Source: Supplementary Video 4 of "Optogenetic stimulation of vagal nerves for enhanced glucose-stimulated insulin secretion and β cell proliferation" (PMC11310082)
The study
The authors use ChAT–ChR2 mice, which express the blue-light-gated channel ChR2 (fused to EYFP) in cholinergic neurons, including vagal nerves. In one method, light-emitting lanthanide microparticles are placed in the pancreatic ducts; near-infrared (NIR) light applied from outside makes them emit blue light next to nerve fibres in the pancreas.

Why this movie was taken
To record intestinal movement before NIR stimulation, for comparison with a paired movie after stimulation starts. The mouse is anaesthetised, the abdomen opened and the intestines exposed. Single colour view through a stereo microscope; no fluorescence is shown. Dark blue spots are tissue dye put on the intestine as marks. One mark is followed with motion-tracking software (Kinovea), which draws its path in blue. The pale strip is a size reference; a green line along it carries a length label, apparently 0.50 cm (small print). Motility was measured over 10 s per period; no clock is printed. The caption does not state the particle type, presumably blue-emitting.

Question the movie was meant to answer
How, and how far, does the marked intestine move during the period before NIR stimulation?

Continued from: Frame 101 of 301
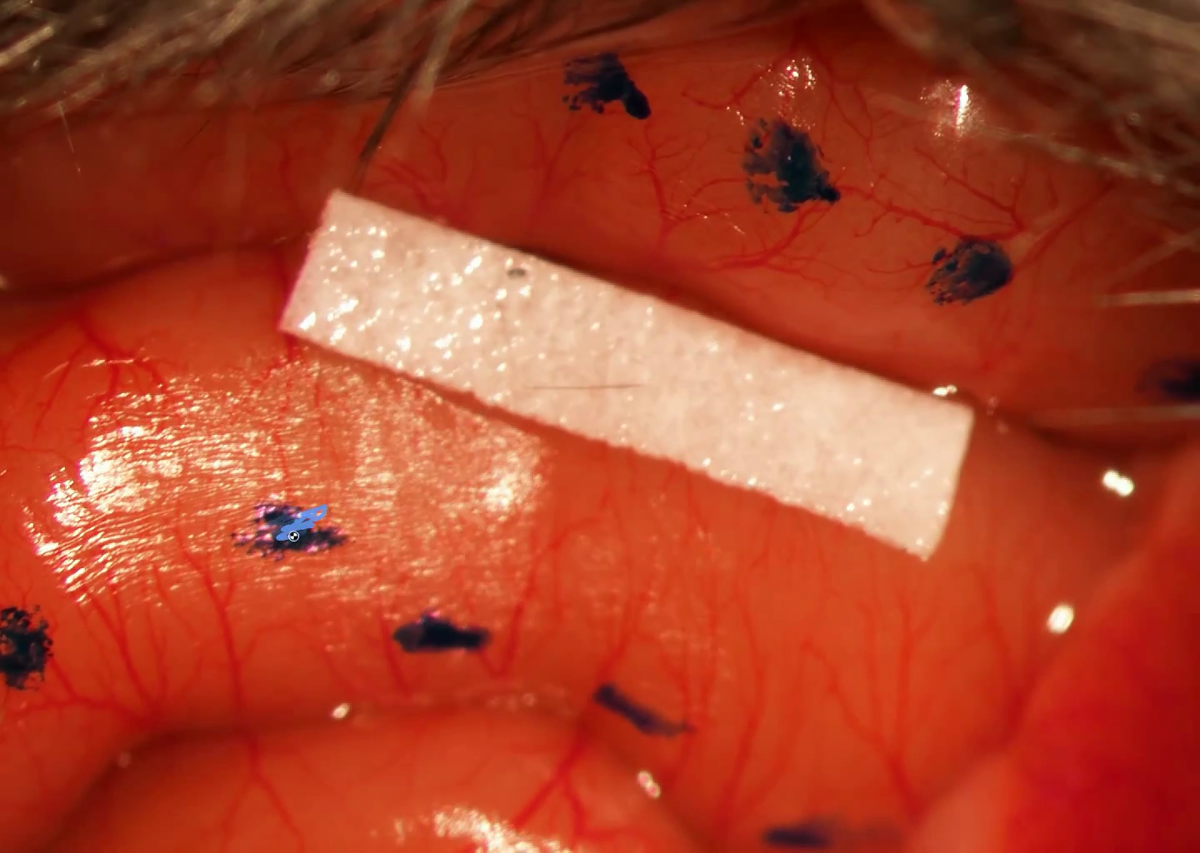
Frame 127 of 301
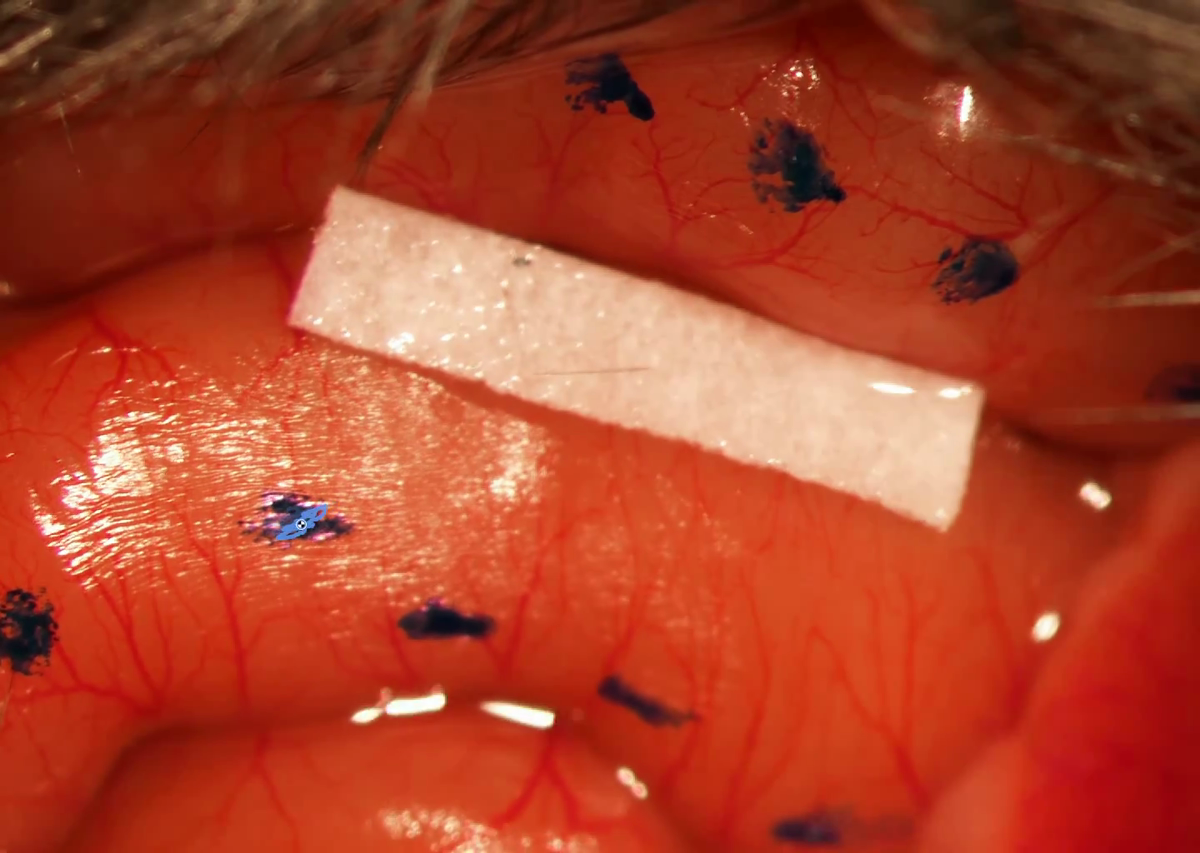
The lower loop is lifting toward the scale strip again, and its visible lower flank starts to widen from its narrowest state so far. Beside the next mark, the wall between that mark and the crease is only about 0.53–0.57 mm wide for much of this interval, against about 0.77 mm at the first lift, and the crease bows up toward the mark. The wall just beyond it is also about 4–5% narrower across the loop, with hardly any change along it. At that stage the strip's far end is sunken and looks broader, so it has tilted. The loop has therefore probably rolled about its length; weak circular contraction could add to this, but the view cannot separate them.

Over about 0.9 s the tracked mark glides roughly 100 µm, the next mark about the same and the farthest one about 75 µm. The tracked mark's spacing to the next reaches its shortest, about 1.27 mm, nearly 4% below its longest. That pair lies obliquely, so roll or narrowing could explain it. The upper loop shifts only about 35–65 µm, too little for shared motion. The strip's far end rises over 200 µm.

This lift begins about 3 s after the first, slower than expected slow waves. A final 25 µm slip is probably the onset of a fifth breath.

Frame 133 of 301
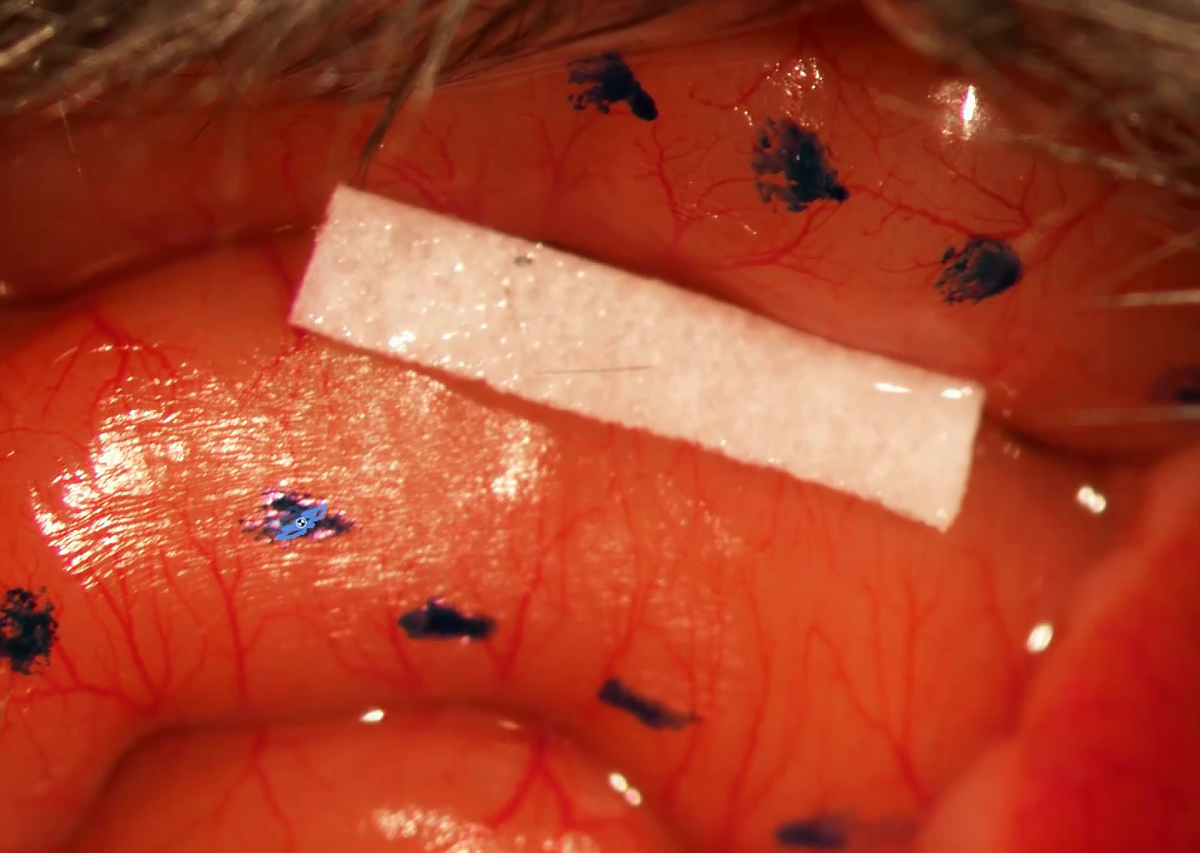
The fifth jolt now passes through the exposed gut, again most likely a breath rather than a contraction of the marked wall. The tracked mark swings roughly 110 µm, mainly back along the loop, peaks about 0.1 s in and returns almost exactly. The strip and upper loop swing with it by about 80–90 µm. Spacing to the next mark stays near 1.3 mm and no constriction ring forms.

The upper loop finishes about 20 µm beyond where the interval began, as expected because the breath had already started by then. Peak to peak, this jolt follows the fourth by about 1.1 s, longer than earlier intervals, so breathing may be somewhat irregular.

Unlike the marks, the crease with the loop below does not recover: its broad highlights shrink steadily to a small spot. Its surfaces are therefore still re-tilting, perhaps because the lower loop is rolling back or a neighbouring loop is relaxing, contracting or shifting its contents.

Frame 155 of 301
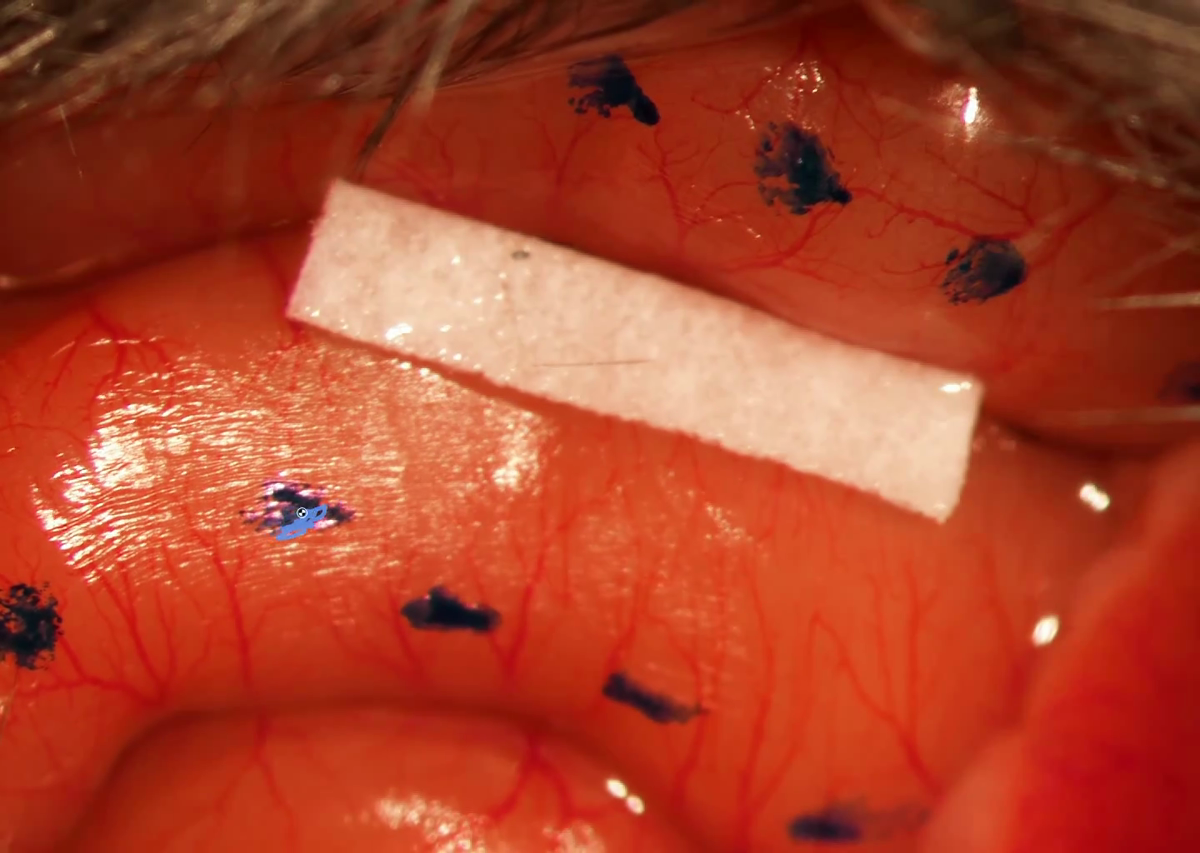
The lower loop rises further toward the scale strip and then almost rests, completing the second lift that the fifth breath interrupted. The tracked mark travels about 90 µm before the end. More than half of this comes in the first 0.15 s, which could include late respiratory recoil, and the rest follows as a slow creep that levels off. The next mark keeps pace, and their spacing stays near 1.3 mm within about 2%, so the muscle between them is still probably being carried. The farthest mark moves more, about 150 µm, and the strip rises too, while the upper loop shifts only about 50 µm.

The visible wall between the next mark and the crease widens again, from about 0.6 to nearly 0.7 mm, and the last highlight along the crease vanishes. The narrowed flank has therefore reopened, by the loop rolling back, by circular muscle relaxing, or both.

At the very end, both loops and the strip slip back together by roughly 30–50 µm. About 0.8 s after the fifth peak, this is probably a sixth breath's onset, though no full jolt is visible yet.

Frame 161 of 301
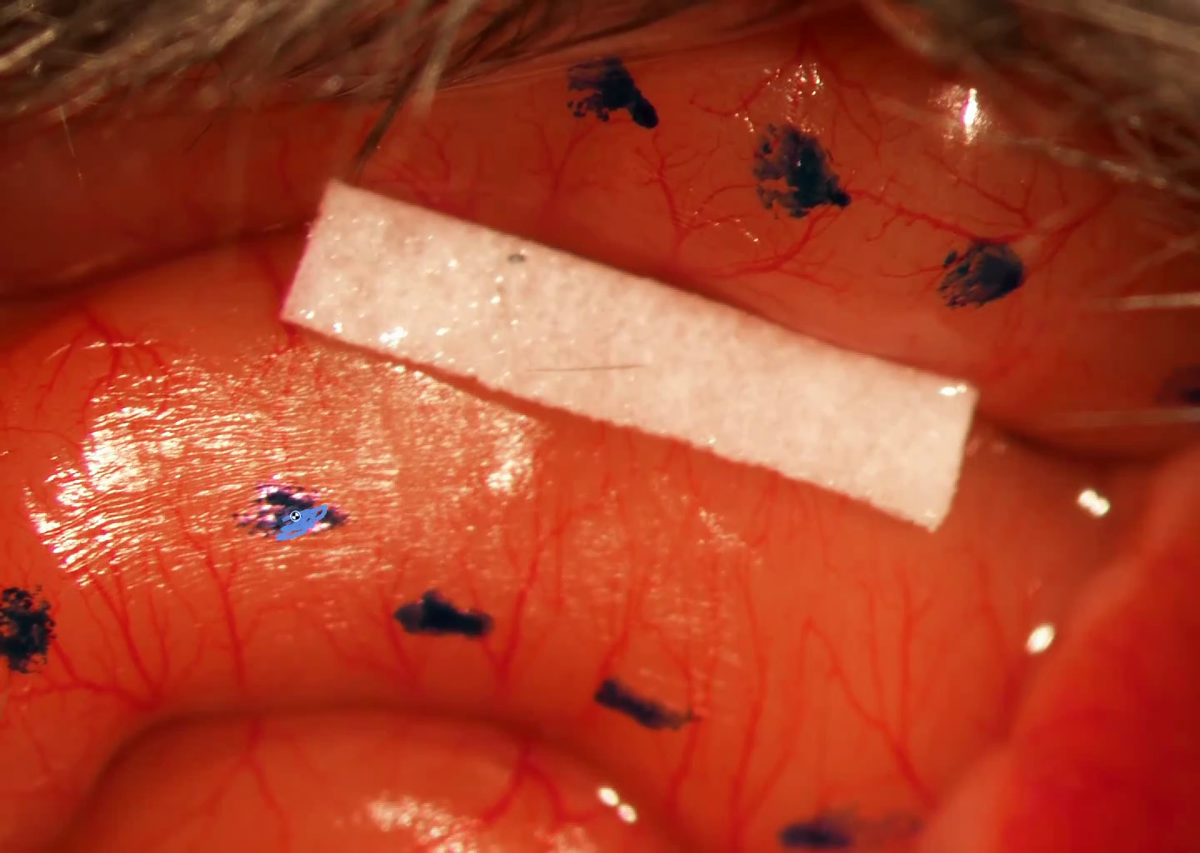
The sixth jolt passes through the gut, confirming that the backward slip at the end of the last interval was its onset. The tracked mark swings a further 130 µm or so, mostly back along the loop and slightly away from the scale strip. It peaks about 0.1 s in and has recovered more than half by the end. The upper loop and strip swing together with it, again pointing to a breath rather than contraction. Spacing to the next mark holds near 1.3 mm and no constriction ring forms.

The upper loop returns to within about 30 µm of its start, but the tracked mark remains about 50 µm away and the farthest mark somewhat more. Recoil is therefore still incomplete on the lower loop, or its second lift is beginning to reverse.

This peak follows the fifth by roughly 0.9 s, so the 1.1 s gap was probably a modest irregularity. Over six jolts, breathing averages about 65 per minute. The crease highlights stay absent, giving no sign of renewed re-tilting there.

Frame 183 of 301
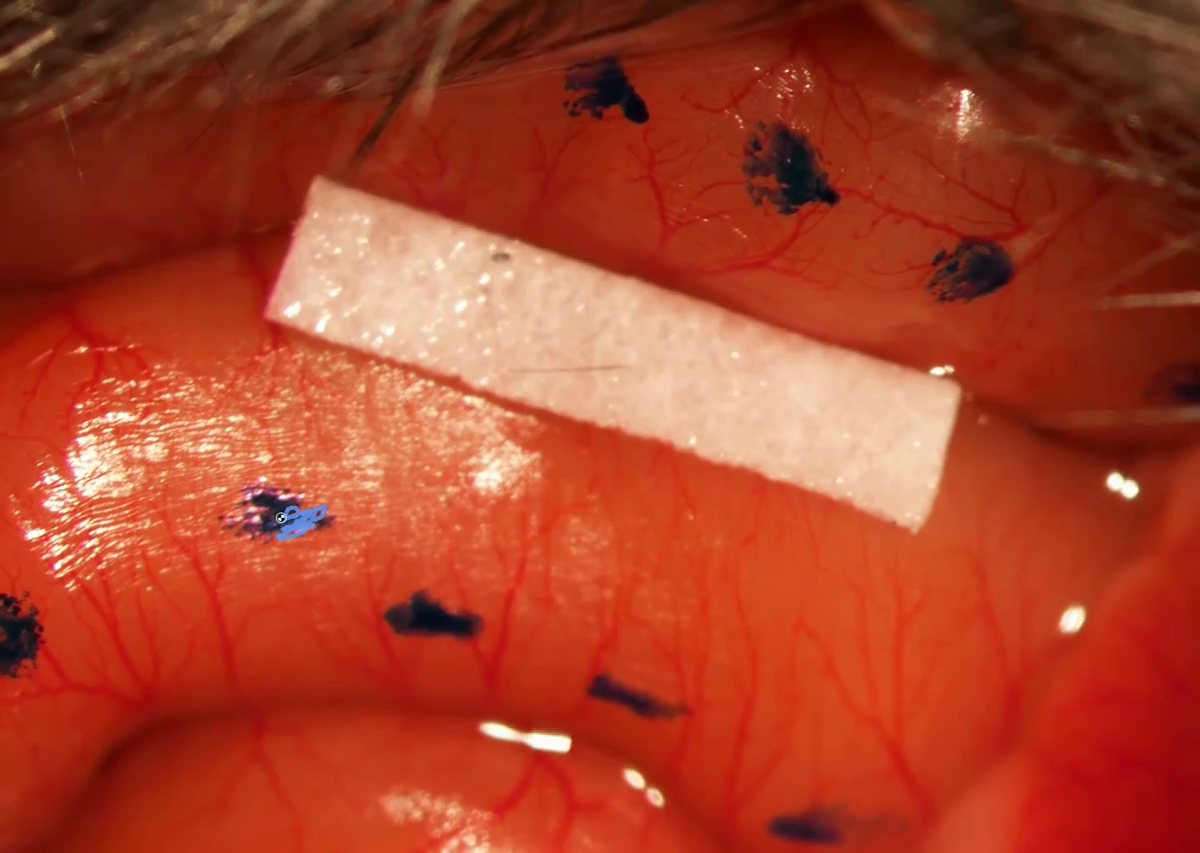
The lower loop finishes recoiling from the sixth breath, then slowly settles back, so its second lift is now reversing. The tracked mark first regains about 40 µm toward the scale strip, then glides roughly 100 µm back along the loop. It still edges toward the strip for about a third of a second before turning away. The upper loop moves only about half as far and does not share these turns, so body motion cannot explain it all. The next mark follows, its spacing still near 1.3 mm within 2%, and no constriction ring forms.

Farther along, the visible wall begins to narrow across the loop again, by nearly 3%, and a highlight reappears along the crease, lengthens and begins to pinch in two. The far end of the strip sinks. The loop is probably rolling, perhaps driven by contraction or shifting contents nearby; weak circular contraction of its own wall remains possible. The two reversals are roughly 4 s apart, slower than expected slow waves.

At the end, both loops and the strip slip back together by about 30 µm, probably a seventh breath's onset, about 0.9 s after the sixth began.

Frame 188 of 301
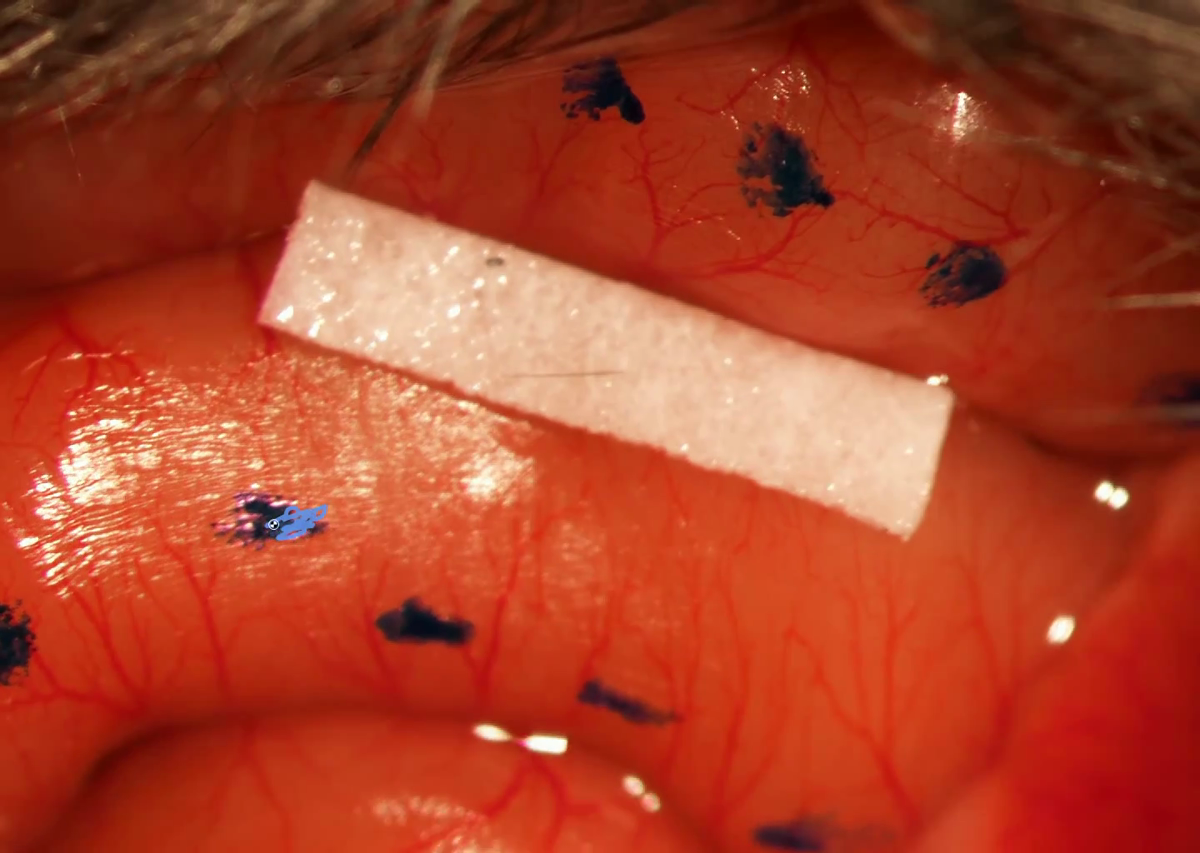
The seventh jolt passes through the exposed gut, confirming that the slip ending the last interval was a breath's onset. The tracked mark swings a further 120 µm or so, back along the loop and away from the scale strip, over about 0.13 s. It then snaps back by nearly half in a single frame. The upper loop swings about 90 µm the same way and begins returning at almost the same moment, so this is shared body motion.

Spacing to the next mark stays unchanged near 1.3 mm and no constriction ring forms. The farthest mark swings more, perhaps 180 µm, and recovers less; its slight approach to its neighbour is within tilt and blur error.

This peak follows the sixth by nearly 1 s, keeping breathing near 65 per minute. The crease highlight stays pinched to a thin waist, consistent with continued re-tilting of the loop below. With recoil only just begun, the second lift's ongoing reversal cannot yet be separated from it.

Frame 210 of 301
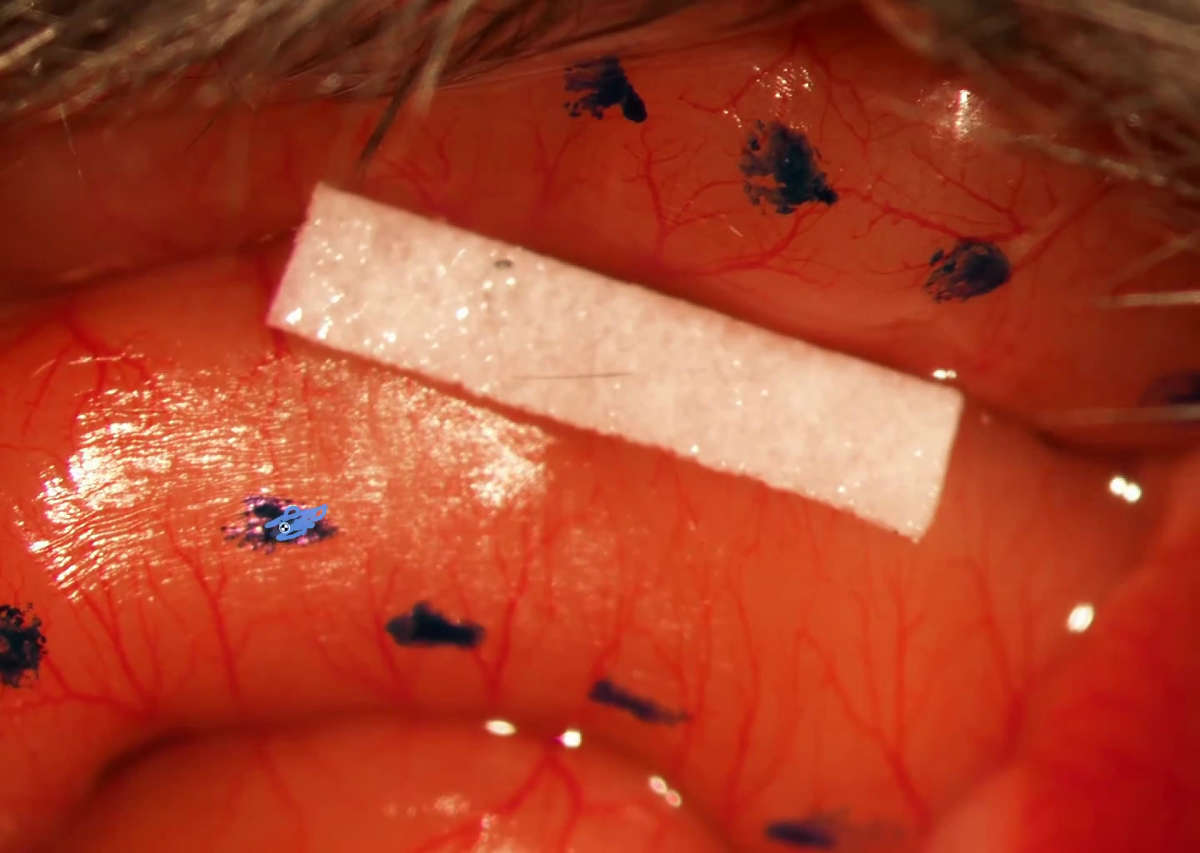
The lower loop finishes recoiling from the seventh breath and then nearly rests, with its flank still narrowed. The tracked mark regains about 60 µm along the loop, nearly all within the first quarter second, then creeps only about 30 µm over the remaining half second. The strip moves back a similar distance and the upper loop less, as in earlier recoils. Spacing to the next mark stays near 1.3 mm, changing by about 1%, and no constriction ring forms.

The pinched crease highlight separates during the recoil. Its larger part shrinks and then holds steady. Beyond the next mark, the wall stays about 4% narrower across the loop than at the last lift, and the crease again lies closer to that mark. The loop is probably holding a rolled position, though a weak sustained circular contraction could look the same. The mark now rests near the settled end of its drawn path, away from the strip, so the second lift's reversal seems largely complete. No shortening along the wall on a slow-wave scale is seen, but weak contractions could go undetected. No eighth breath is clear yet, about 0.8 s after the seventh peak; a final slip of under 20 µm may be its onset.

